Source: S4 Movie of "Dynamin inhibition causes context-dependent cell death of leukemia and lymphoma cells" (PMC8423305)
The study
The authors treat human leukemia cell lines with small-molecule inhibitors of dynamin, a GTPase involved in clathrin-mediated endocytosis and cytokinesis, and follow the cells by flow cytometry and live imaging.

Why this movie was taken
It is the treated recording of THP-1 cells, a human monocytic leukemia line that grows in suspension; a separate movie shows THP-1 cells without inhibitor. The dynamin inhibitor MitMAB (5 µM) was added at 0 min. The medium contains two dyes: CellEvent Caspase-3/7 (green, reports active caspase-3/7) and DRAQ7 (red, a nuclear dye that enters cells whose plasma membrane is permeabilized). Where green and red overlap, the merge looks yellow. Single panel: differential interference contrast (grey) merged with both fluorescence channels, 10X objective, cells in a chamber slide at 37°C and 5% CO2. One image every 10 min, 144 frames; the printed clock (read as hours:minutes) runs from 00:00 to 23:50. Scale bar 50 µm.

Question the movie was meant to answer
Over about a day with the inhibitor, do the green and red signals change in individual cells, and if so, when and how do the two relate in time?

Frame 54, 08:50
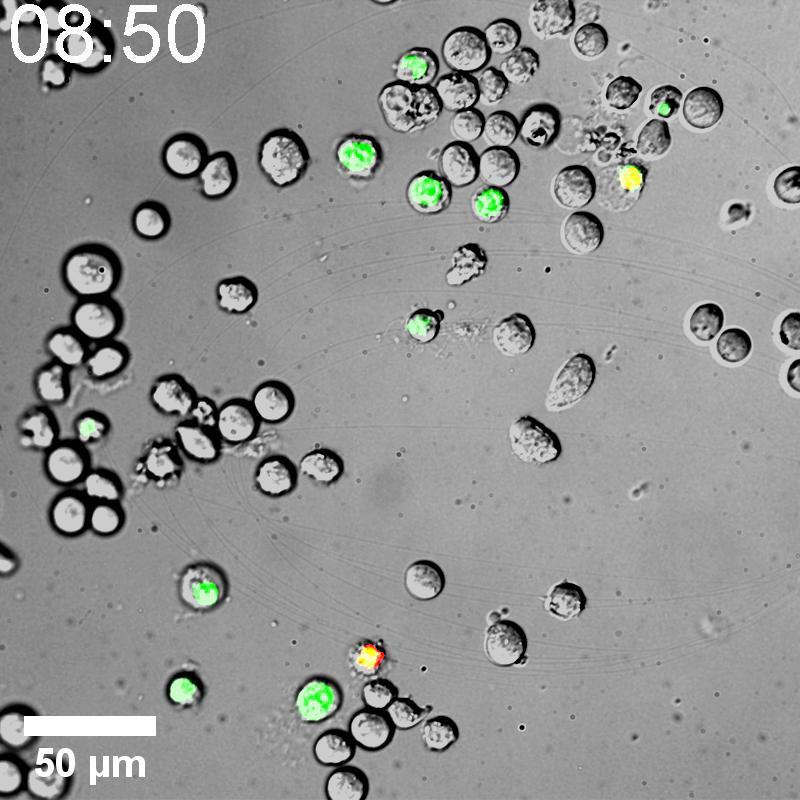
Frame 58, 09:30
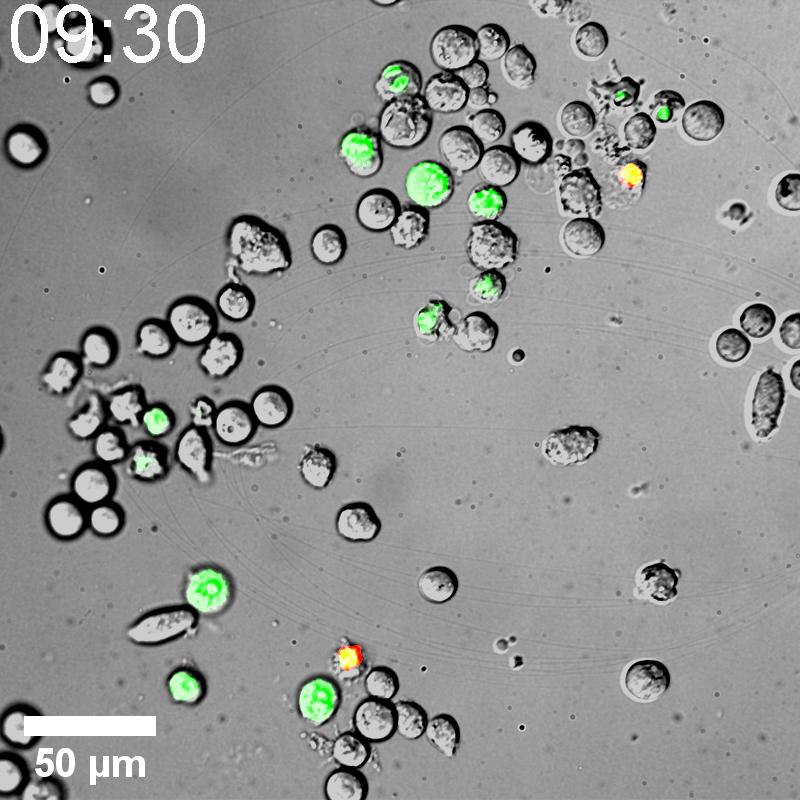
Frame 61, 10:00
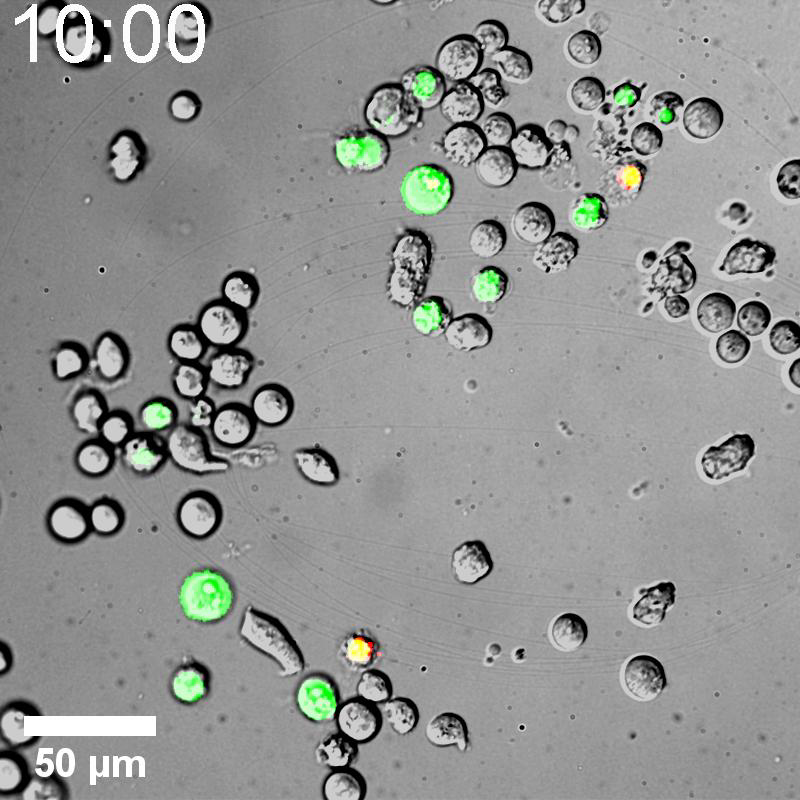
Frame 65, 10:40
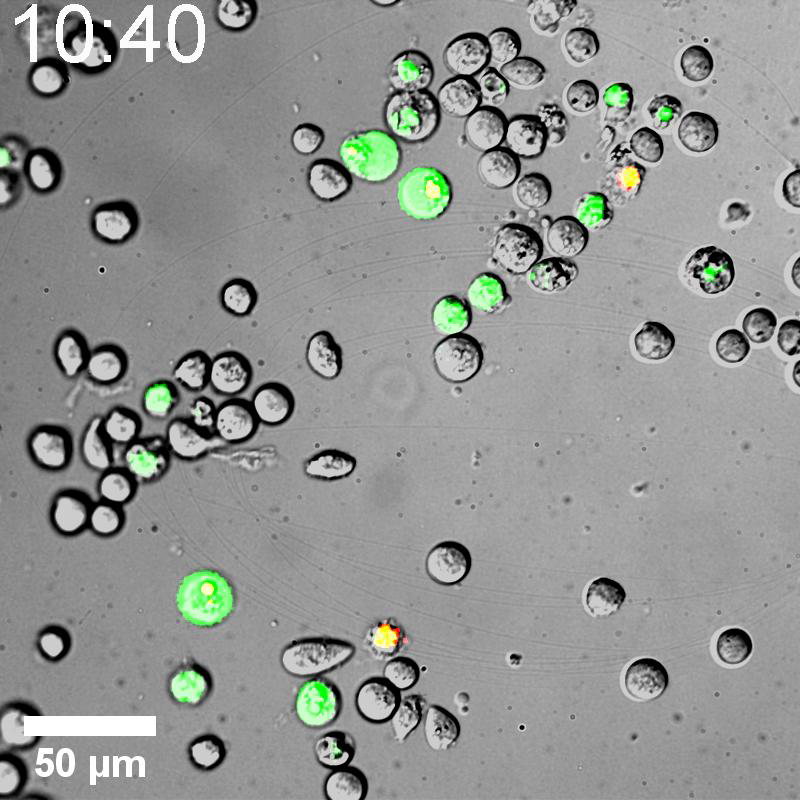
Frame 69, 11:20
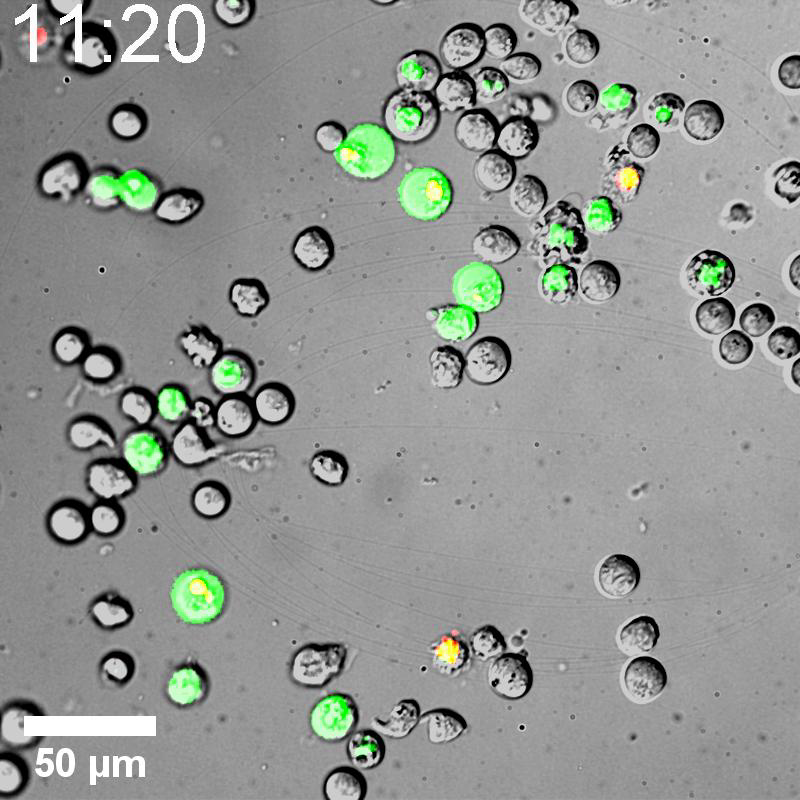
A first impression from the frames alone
Two nominally DNA-binding dyes mark different compartments: CellEvent fills the swollen body while DRAQ7 marks only a compact core. In several cells CellEvent spreads from a core through the whole swollen body before DRAQ7 is detectable. When DRAQ7 enters, it overlaps only one compact spot and the body stays CellEvent-only, sometimes for hours. If the diffuse zone were DNA released from the nucleus, an entering DNA dye should label it too. The zone may instead be free or RNA-bound freed dye, or DNA fragments too small or sparse for DRAQ7. The spread could mark loss of the nuclear permeability barrier inside a still-sealed cell, a step between caspase activation and membrane failure that the two-dye scheme does not name. Different display thresholds for the two channels could produce part of this.

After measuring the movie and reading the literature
Caspase dye fills dying cells, later leaks out
In one recording of drug-treated THP-1 leukemia cells, 22 tracked cells were flooded by the green caspase dye before the red death dye marked a small core, and in 16 of them the green later shrank back; excess freed dye and clipped display settings explain this more simply than a new step in dying.

What cannot be tested comes first. The movie is a clipped colour merge, without raw channels, nuclear-envelope marker, nuclease treatment or detergent control. Why the two dyes occupy different areas is therefore inference. What follows is counted in one treated THP-1 movie.

The first reader's observation holds. Green begins in a core, spreads to the cell edge, and later red appears over a small spot. Following 22 cells from the moment a compact red core appeared in a green-filled cell, displayed red in the green body exceeded noise in 0 of 22, and red reached a median of 25% of the filled area. The same measurement does detect diffuse red when present: it read 160-173 in one CCRF-CEM cell. Fill preceded red by a median of about 2.3 h in 29 region tracks, with wide and approximate lags.

The diffuse green is usually temporary. It fell below 55% of its area in 16 of 22 tracks, median 85 min after red, although one of these is probably a segmentation error. Among 15 followed for at least 4 h, 12 contracted and 3 stayed filled. An earlier tracking gave 15 of 29, and six of its 14 non-contracting tracks had 20 or more frames of follow-up. In one cell red was flat while green halved; that argues against slow red entry as the only cause, but it is one cell, and in others red was still rising.

The display exaggerates the contrast. Green is saturated across body and core, and Fig 5B shows flat green discs beside small red spots. Faint red below the black level remains possible.

I favour, at about 60%, ordinary dye behaviour in secondary necrosis: excess freed CellEvent in the cytosol, DRAQ7 on condensed chromatin, and loss of cytosolic dye after membrane failure. Bleaching and cell shrinkage were not separated from leak. Nuclear barrier loss is known in apoptosis, but a small dye does not need it, so a new stage is not established.

The full pattern was counted in 242 object-frames here and none in the other three movies, a weak negative because untreated cells rarely die and CCRF-CEM cells are smaller. Red wider than green also occurs, including 91 object-frames in this movie, so the compartments are not fixed.

The paper reports only caspase signal before DRAQ7. The nearest opened work is size-dependent content loss in secondary necrosis. What is left is a caution: in these cells CellEvent area is not nuclear area, and its shrinkage after red entry need not mean falling caspase activity.

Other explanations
1. Display scaling alone (about 15%). For: green saturated in body and core, flat discs in Fig 5B; faint DRAQ7 below black level cannot be excluded. Against: green area rises and falls within single cells.

2. Nuclear barrier loss inside a still-sealed cell, releasing dye, RNA or short DNA (about 15%, may accompany the best explanation). For: green spreads from a core before red; barrier loss in apoptosis is established. Against: a small dye does not need barrier loss to cross nuclear pores (established knowledge). Untested here.

3. Glare or out-of-focus light from the core (under 5%). Against: green reaches the DIC cell edge, then shrinks while the core stays bright.

4. Slow DRAQ7 entry with chromatin as a sink (about 5% as sole cause). For: in cells A and B core red rises for hours, and at contraction red is often still only 46-90% of its final value. Against: cell C, a single cell, with flat red and no displayed body red.

5. Competition or energy transfer between the dyes: could dim core green, does not predict a red-free body; not testable with clipped green.

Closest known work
Nearest: PMC8720079 (passages read). Same: content loss and gradual permeabilization around nuclear-dye entry in apoptosis-driven secondary necrosis. Differs: L929 cells, anti-Fas, dextrans and SYTOX Blue; no caspase-dye distribution.
PMC7184752 (passages read): review of caspase-raised nuclear envelope permeability; no CellEvent/DRAQ7.
PMC8289853 (read): two impermeant nuclear dyes enter the same dying cells at different times; timing, not compartment.
PMC6288192 (passages read): apoptotic THP-1 cells reach secondary necrosis with or without GSDME; no CellEvent distribution.
PMC5261025 (passages read): viability-dye labelling is not stoichiometric; CellEvent and DRAQ7 each compared with annexin V.
PMC8423305 (source): order only.
Left as new: only the description of CellEvent filling the cell, a compact red core, and green contraction afterwards, in one movie. Ten searches found no such description, but they cover titles and abstracts of open papers only.

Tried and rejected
True green core-to-body ratio: not measurable, green clipped. Faint DRAQ7 in the body: none displayed (0 of 22, a check, with a positive control), but black-level clipping leaves it open. Cell C's apparent growth to 3500 px: rejected, mask joined a neighbour. My earlier wording that the non-contracting tracks were mostly followed too briefly: wrong, six of 14 had 20-55 frames, so I re-tracked from the red cores. Core glare: rejected. Bleaching and cell shrinkage as causes of green contraction: not tested.

